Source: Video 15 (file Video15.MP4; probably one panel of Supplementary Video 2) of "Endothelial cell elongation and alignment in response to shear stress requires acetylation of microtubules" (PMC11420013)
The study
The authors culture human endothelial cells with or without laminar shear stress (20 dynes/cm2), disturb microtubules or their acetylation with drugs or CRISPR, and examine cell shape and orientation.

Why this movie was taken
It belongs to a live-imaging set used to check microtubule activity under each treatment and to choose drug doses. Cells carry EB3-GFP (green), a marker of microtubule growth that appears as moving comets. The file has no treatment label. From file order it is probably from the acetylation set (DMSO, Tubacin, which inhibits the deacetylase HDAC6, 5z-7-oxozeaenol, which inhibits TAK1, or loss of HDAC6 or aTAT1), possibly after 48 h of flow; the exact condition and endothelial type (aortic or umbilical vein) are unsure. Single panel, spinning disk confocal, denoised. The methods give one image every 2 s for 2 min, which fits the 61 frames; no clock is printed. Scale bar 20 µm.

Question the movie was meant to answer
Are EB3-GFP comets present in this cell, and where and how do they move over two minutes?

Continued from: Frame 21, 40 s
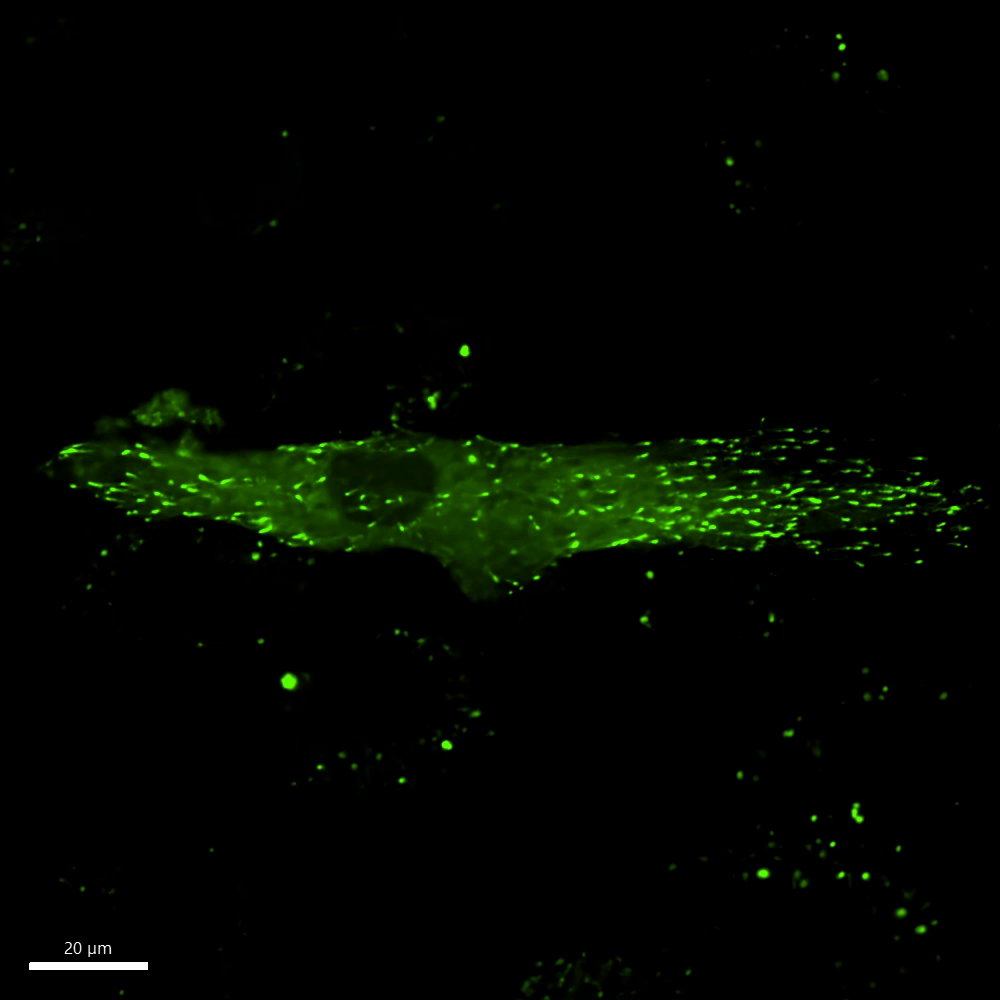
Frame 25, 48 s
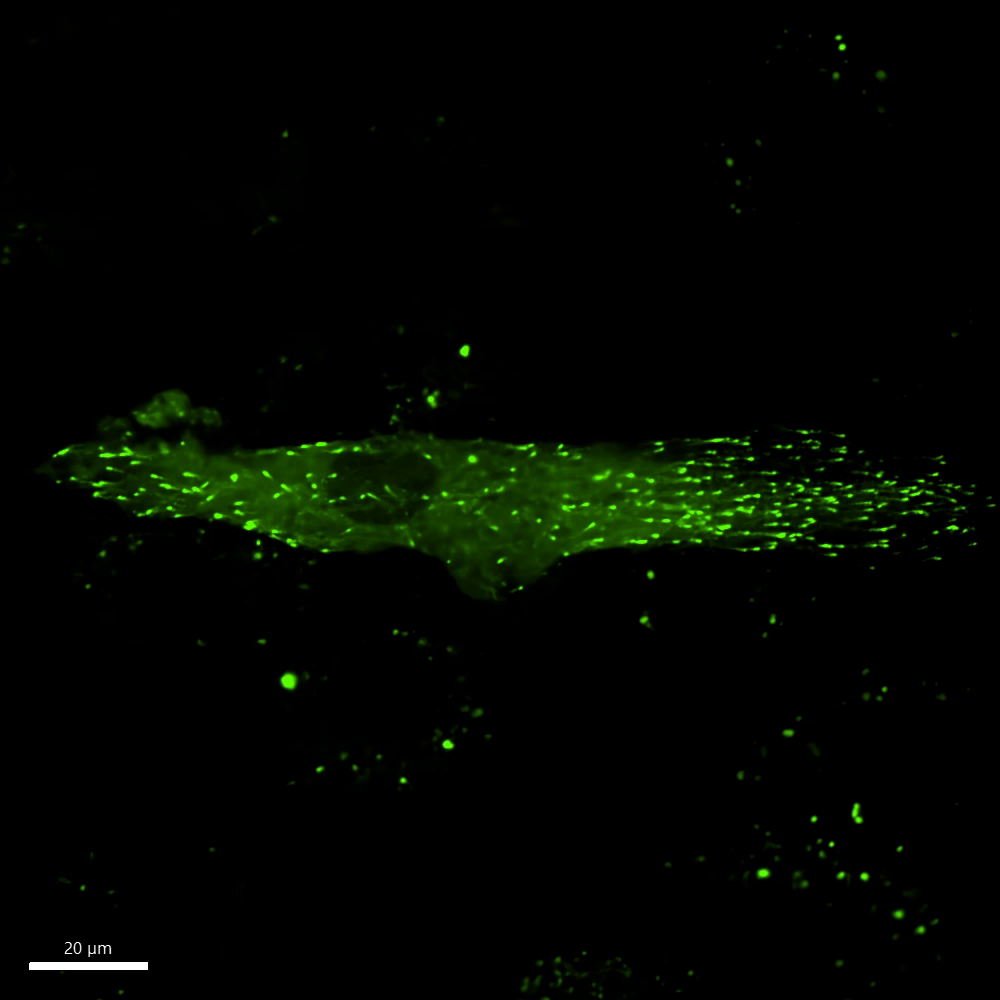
The long arm's microtubules keep growing outward with no sign of slowing: comets that can be followed at its lateral margins advance about 2.5 to 3.2 µm in eight seconds, or 0.3 to 0.4 µm/s. Steady growth at constant density probably means new plus ends keep entering the arm as others stop.

At the lateral edge, the oblique plus end described earlier first keeps its pace, then gains only about 0.7 µm in the last four seconds and dims almost to nothing. Dimming along with slow growth suggests a shrinking EB3 cap, a common prelude to pausing or catastrophe. At the extreme tip, a plus end again occupies the outermost position, 2 to 3 µm beyond the main cluster and close to where an earlier comet had stalled, so that place is probably the same limit reached once more.

The bulge's flank has fewer comets; a leading one moved toward the long arm, then faded, so traffic along this route is intermittent. At the short arm's tip, the edge-following EB3 signal shifts outward by 1 to 2 µm. Several comets still cross over or under the nucleus, and the clearest of them grow toward the short arm, so growth there has not stopped.

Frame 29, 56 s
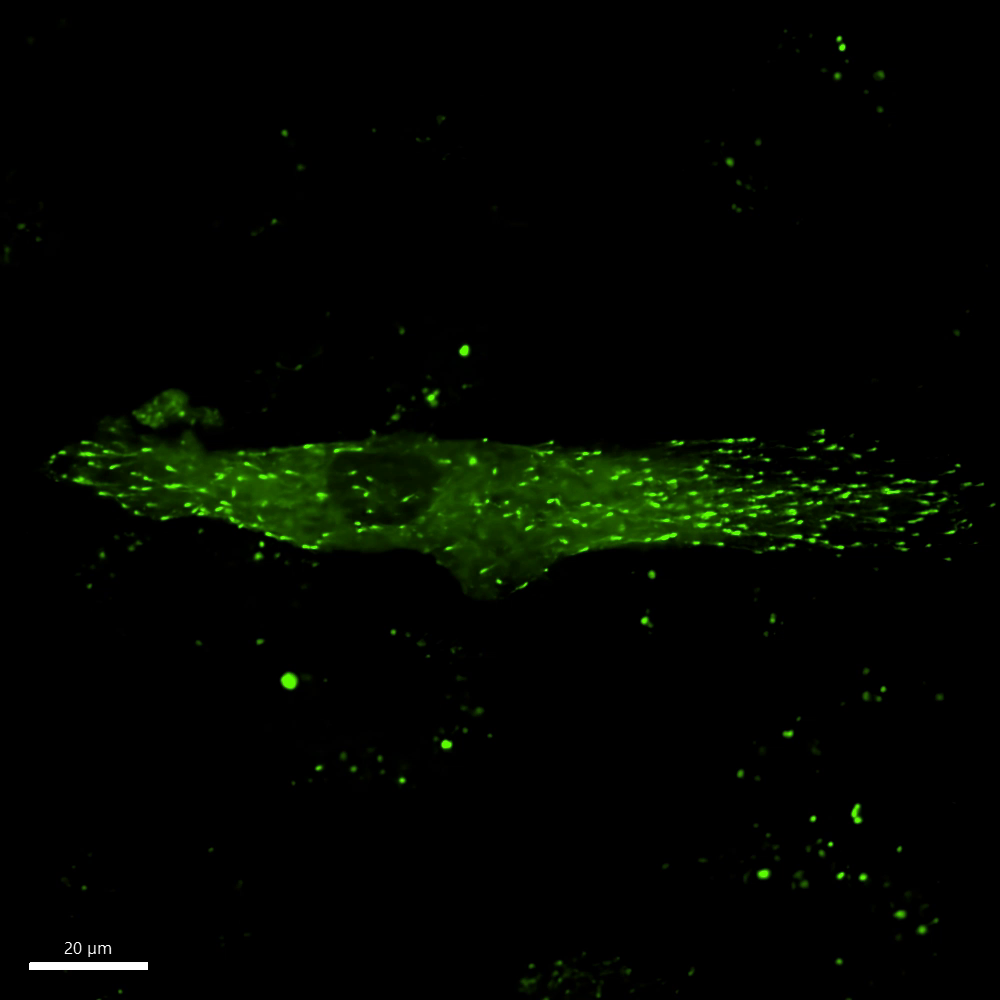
Microtubules keep growing across the nuclear region: several short comets lie over or under the nucleus, and those that can be followed run mainly toward the short arm, one of them by about 3 µm in eight seconds. That is as fast as in the arms, so passing the nucleus does not visibly hinder a plus end.

In the long arm, outward growth remains steady. One followable comet at the margin on the bulge's side advances about 3 µm in eight seconds, near 0.38 µm/s, while another closer to the tip gains only about 1.7 µm, again fitting slower growth near the boundary. The dim outermost comet barely advances, as if it too has met that limit.

At the short arm's tip, EB3 again outlines the rounded margin as a dotted arc, another round of edge-following there. Comets reappear inside the bulge, and one seems to grow toward its end, so not every microtubule there turns into the long arm, though that match is tentative.

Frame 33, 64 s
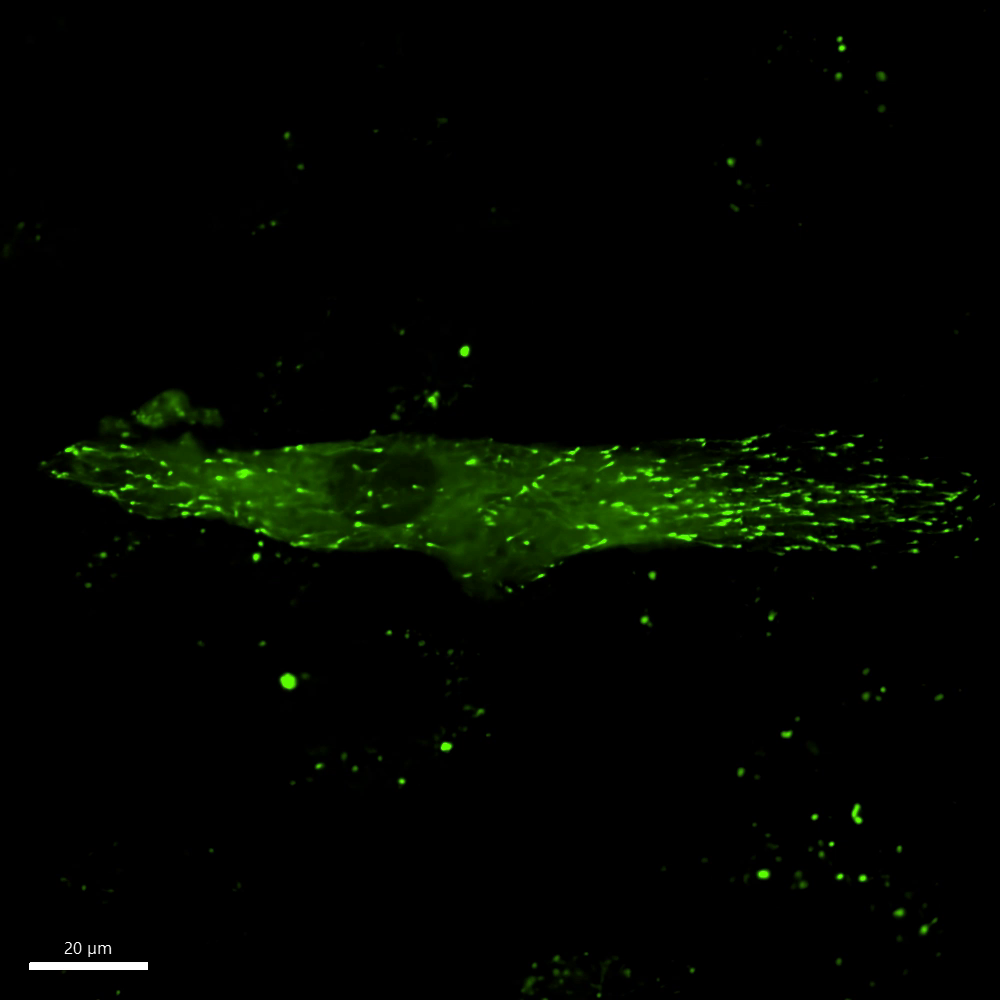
Between the nucleus and the long arm, microtubules now fan out toward the margin opposite the bulge: several comets line up obliquely there, with fine streaks behind them, and merge with the axial array farther out. This probably reflects plus ends sharing a track or a common origin beside the nucleus, as a nearby centrosome or Golgi would give. The streaks could be weak EB3 on older lattice, sharpened by a slight focus change.

On the bulge's flank, a comet grows about 3 µm toward the long arm, near 0.4 µm/s, renewing that route. The long arm's margins keep their outward pace, although one comet at the edge opposite the bulge gains only about 1.5 µm and then stalls.

The dim outermost comet at the long tip has gone, probably because its microtubule stopped growing. The short tip's dotted arc has largely faded too, leaving bright comets just behind it. Comets over or under the nucleus persist, so central growth continues.

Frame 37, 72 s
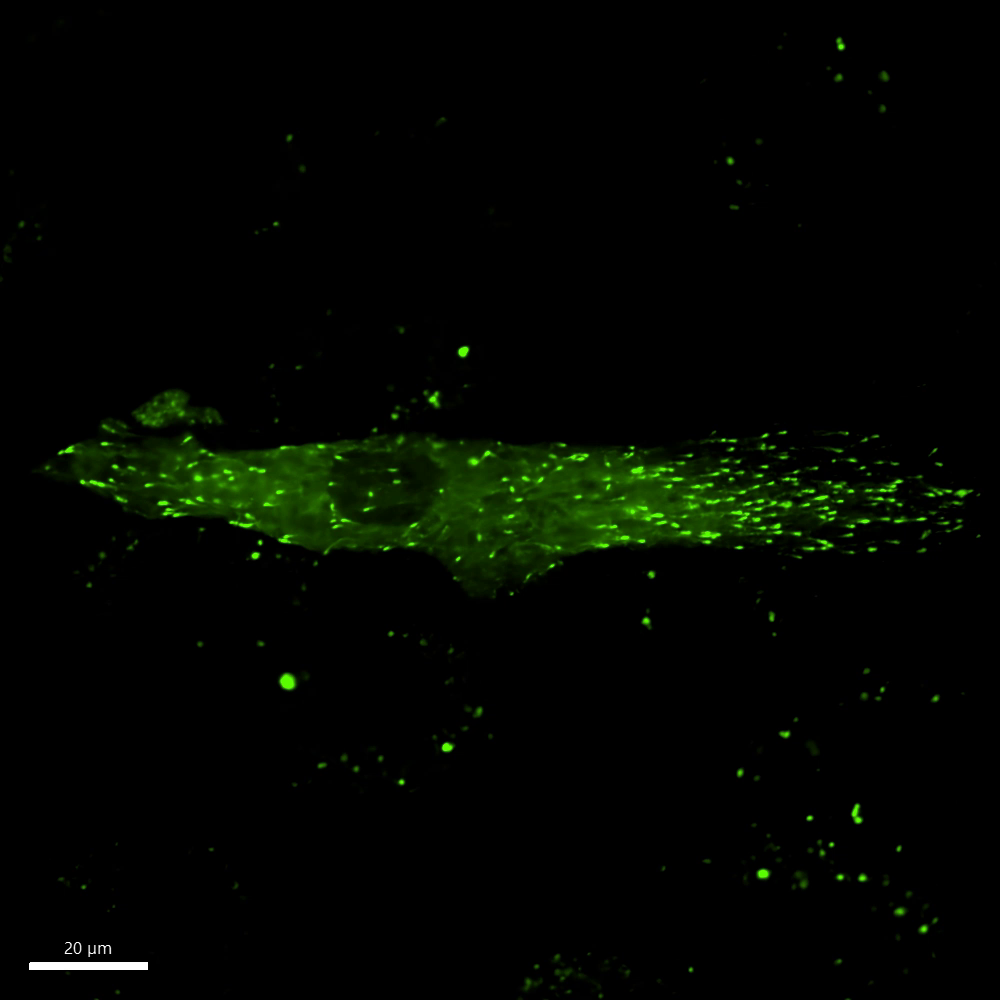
The long arm's microtubules are still growing outward without slowing. Two neighbouring comets on the margin opposite the bulge advance about 3 µm, and another behind them nearly as far, giving 0.33 to 0.4 µm/s. Several bright comets now bunch near the extreme tip, where they were scattered before. This probably reflects axial plus ends arriving and slowing where the cell narrows, more than new growth starting there.

The oblique fan beside the nucleus has broken up into separate short comets, so that alignment was brief. At the short arm, the very tip is now almost empty while a bright comet group stays nearly in place on one side of it, again suggesting brief occupancy at the end.

Over or under the nucleus, two spots hold their positions through the eight seconds, so they may be paused ends or vesicles. That weakens the earlier reading that all signals there show continuing growth, although other short comets do change position.

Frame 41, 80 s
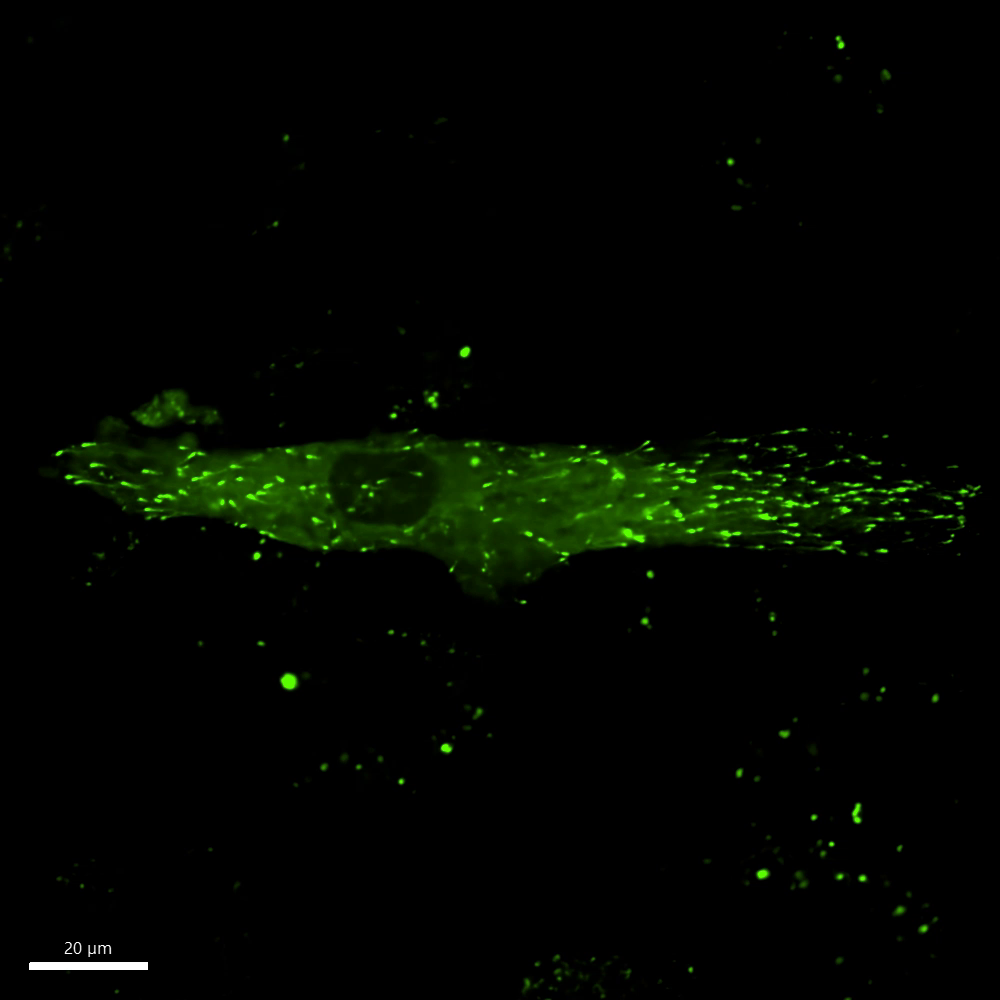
The long arm's microtubules have reached its end margin: several comets now sit side by side across the extreme tip, a line that took shape over the last few seconds where there had been a looser bunch. Plus ends on parallel tracks are probably stopping at the same boundary, or bending along it, which supports arrival and slowing over new growth at the tip. Behind them, growth is undiminished; a followable comet on the margin opposite the bulge advances about 3.4 µm in eight seconds, near 0.4 µm/s.

At the bulge, one comet moves about 2 µm outward, just beyond the visible cytoplasmic haze, so microtubules can probably enter a thin, dim edge there. Another follows the flank to the long arm's base, then slows sharply.

The short arm is resupplied, with comets advancing toward its tip along both edges. One round spot between nucleus and long arm does not move, and neither does one over or under the nucleus; both are more likely vesicles or paused ends than growing microtubules.

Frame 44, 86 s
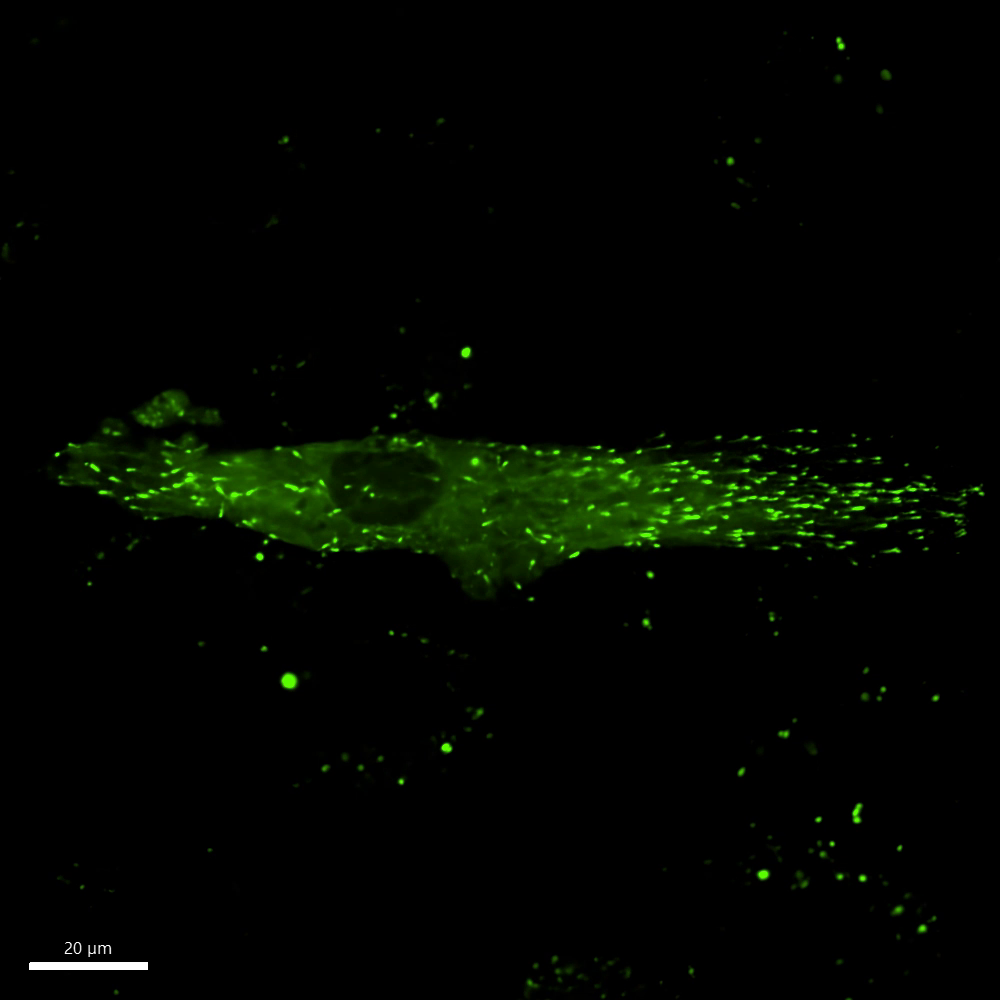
The long arm's microtubules keep growing outward, while those at its extreme tip stay held at the boundary. On the margin opposite the bulge, an oblique comet advances about 2.5 µm in six seconds, near 0.4 µm/s, yet the line of comets across the tip keeps its position and merely breaks up and rearranges. Individual plus ends there are probably being replaced without the cell extending.

Where the long arm begins, a bright clump on the bulge's side moves outward and separates into several comets. It was therefore probably a group of plus ends passing together along neighbouring tracks, perhaps a bundle, rather than a vesicle.

The flank comet that had slowed at the arm's base gains another 1.5 µm or so, so it had not stopped. Inside the bulge, other comets point toward its edge, fitting continued probing there.

At the short tip, the brightest comets have dimmed, again showing short-lived occupancy. The round spot between nucleus and long arm remains stationary.

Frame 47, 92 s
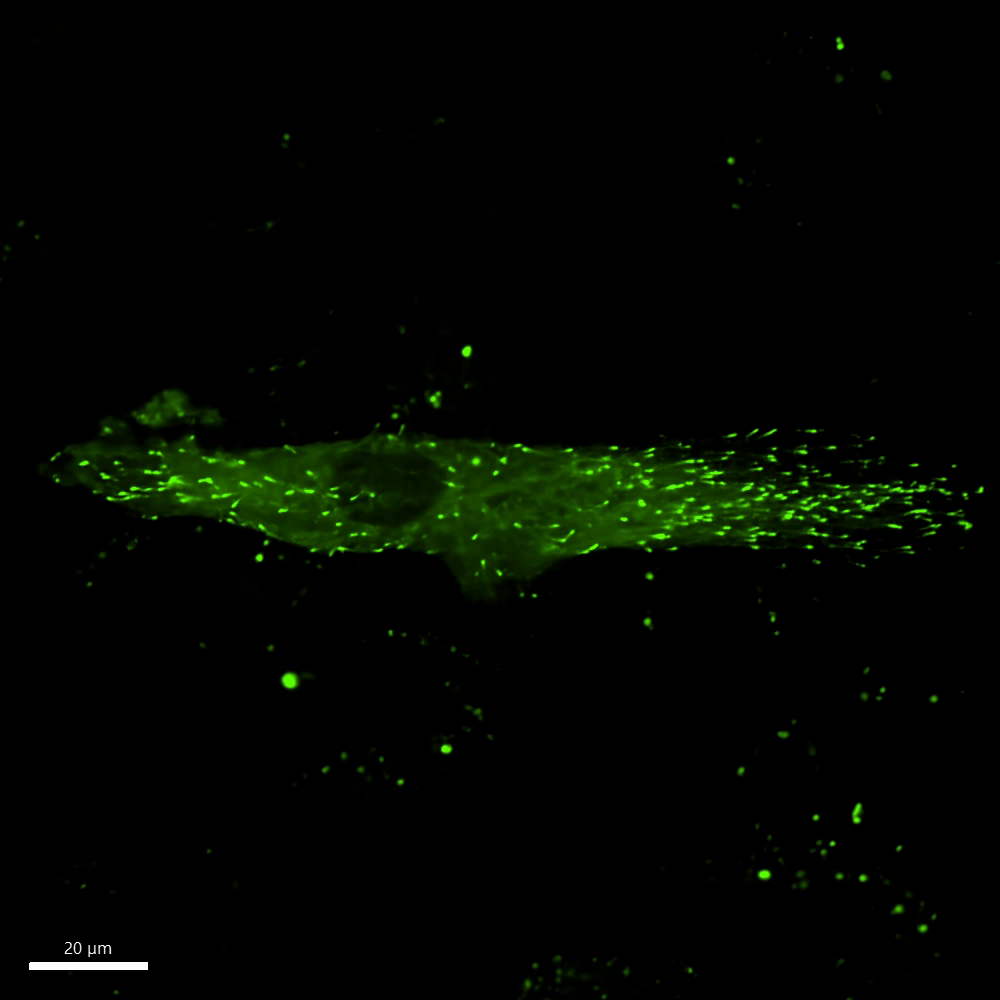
Plus ends at the long arm's extreme tip have largely stopped growing. Only a few bright comets remain of the group that lay across that boundary, while many more sit just behind it. The tip itself does not advance, so this again looks like loss of EB3 caps after arrival, with replacements on the way.

Growth behind it continues. On the margin opposite the bulge, oblique comets advance roughly 2.5 to 3 µm in six seconds, at or slightly above the earlier pace, though an outer pair there barely shifts. The comet on the bulge's flank gains about 2 µm along the arm's edge and dims, probably nearing a pause.

At the short arm, small comets again dot the rounded tip, with a dense row behind them along the bulge-side edge.

Fine streaks reappear beside the nucleus while its outline stays clear, so a focus shift is not needed to explain them. They are probably weak EB3 on older lattice, which would mark microtubules without showing that they grow. The round spot there still does not move.

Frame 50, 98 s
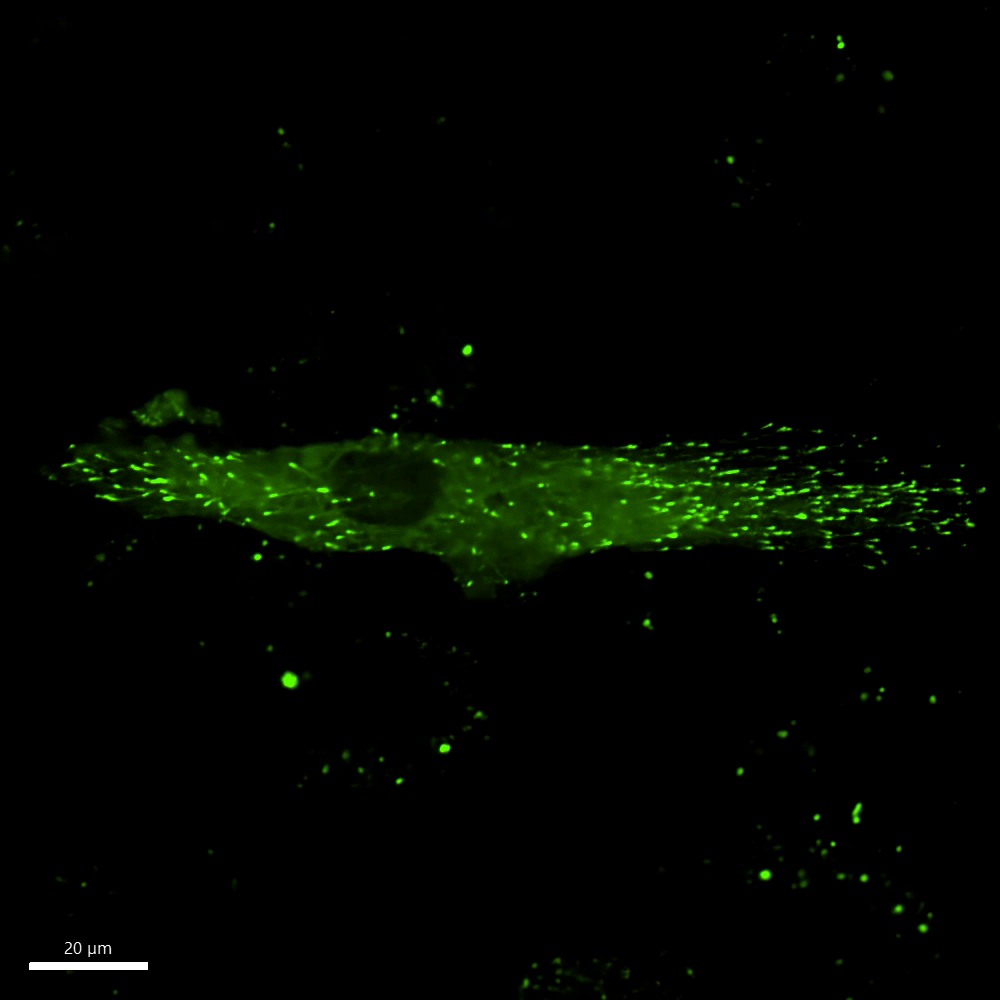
Growing microtubules are refilling the short arm's end: bright comets, tails trailing toward the nucleus, now crowd just behind and into a tip that held only small comets six seconds ago. Renewed supply after each loss fits continuous outward growth with brief occupancy at the boundary.

The long arm shows the slowing in sequence. On the margin opposite the bulge, one oblique comet advances about 2.5 µm, near 0.4 µm/s, while one ahead of it moves at first and then slows, and another farther out nearly stops after a short step. Plus ends on neighbouring paths thus slow at different times, probably as each meets the local cortex. Comets at the extreme tip gain at most about 1 µm.

In the bulge, a comet grows about 1.5 µm toward the end, then stalls near its edge, supporting probing there. Two spots just beyond the haze stay fixed, but both came to these places as moving comets. They are therefore probably plus ends that have paused in a thin margin, still carrying some EB3, rather than vesicles.

